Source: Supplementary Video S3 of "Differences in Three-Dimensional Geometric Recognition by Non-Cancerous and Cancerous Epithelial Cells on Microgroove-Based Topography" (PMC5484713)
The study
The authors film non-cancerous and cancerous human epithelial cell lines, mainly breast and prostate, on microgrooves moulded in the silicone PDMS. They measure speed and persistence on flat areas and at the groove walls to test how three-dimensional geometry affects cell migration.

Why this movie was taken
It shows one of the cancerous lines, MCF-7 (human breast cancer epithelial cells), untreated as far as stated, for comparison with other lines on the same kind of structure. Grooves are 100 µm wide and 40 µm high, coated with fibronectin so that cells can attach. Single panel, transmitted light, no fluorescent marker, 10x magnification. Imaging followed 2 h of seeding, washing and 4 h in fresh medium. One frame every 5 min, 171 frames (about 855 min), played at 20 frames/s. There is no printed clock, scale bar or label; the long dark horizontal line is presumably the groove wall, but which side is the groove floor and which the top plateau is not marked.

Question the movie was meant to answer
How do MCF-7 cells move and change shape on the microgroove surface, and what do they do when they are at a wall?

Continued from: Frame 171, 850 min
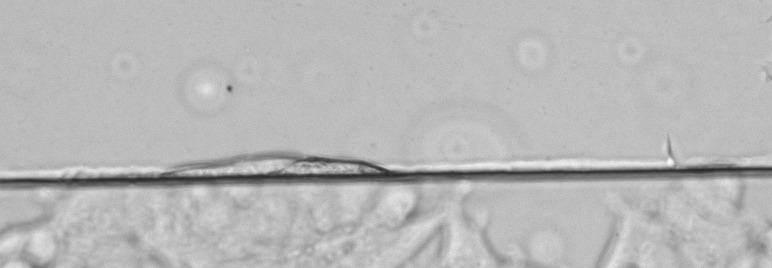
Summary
MCF-7 cells move here by extending actin-driven protrusions, gripping fibronectin (known to involve integrins) and contracting with actomyosin; their tendency to cohere competes with spreading. In the first 45 min, single wall cells alternated between domes, wedges and spheres as they moved along the wall in short, reversing runs. Two cells touched from 40 min, stretched apart and separated by 95 min. Two then left the wall (150–215 min), and one of these later travelled more than five diameters back toward the central pair. By 460 min the central cells had gathered; some probably divided at 475–485 min, and by 510 min they had compacted into an aggregate. The aggregate rose from the wall at 540–560 min, straddled the edge, balled up again by 600 min, then spread from 620 min. One lobe faded into the group across the wall while the rest came back into focus after 700 min, probably descending, and formed a long, thin body by 850 min. That group meanwhile expanded through repeated advances and withdrawals into a broader sheet, its cells rounding up to divide (clearest at 415–425 and 570–590 min) and spreading again.

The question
The movie answers this partly. MCF-7 cells at the wall moved intermittently along it, reversing often and changing between spheres, domes and wedges (0, 45 and 215 min). The wall guided them without confining them: two cells were off it for parts of 150–440 min, and cells later spread along it as thin processes (790–850 min). Contact changed their behaviour, giving separation at first and aggregation later. The aggregate straddled the edge at 560 min and part probably joined the group by 710 min, but no individual cell's crossing is certain. This movie alone gives no comparison with other lines, and focus, overlapping cells and the unmarked floor limit the reading.

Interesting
First, a rounded cell that barely spread travelled far and returned to the others (315–450 min), although single MCF-7 cells on fibronectin are nearly immobile in other work (PMC8584475). This could be weakly adhesive migration or attraction to neighbours. Fluid drift is possible for 315–330 min, when another cell moved in step, but the two moved independently before that. My confidence is low to moderate; tracer beads, still medium and integrin blocking would separate these.

Second, the aggregate rose within about 20 min, beside an advancing group, after its cells had wandered singly without crossing. It lost focus while fixed marks stayed sharp, and part of it later regained focus. Cohesion may help cells over an obstacle, by pulling or by height alone, but a loosely held mass could also have been lifted by fluid. My confidence is high for the change of height and low for the cause; confocal imaging of labelled membranes, with E-cadherin or myosin II inhibited, would test it.

Third, the group's fronts repeatedly reached or overhung the edge (notably 355–500 min) and withdrew, until a probable lamella extended over it at 840–850 min. The sharp edge may hinder protrusion by bending actin bundles and adhesions. My confidence is low; live actin and paxillin imaging on edges of different curvature would test it.

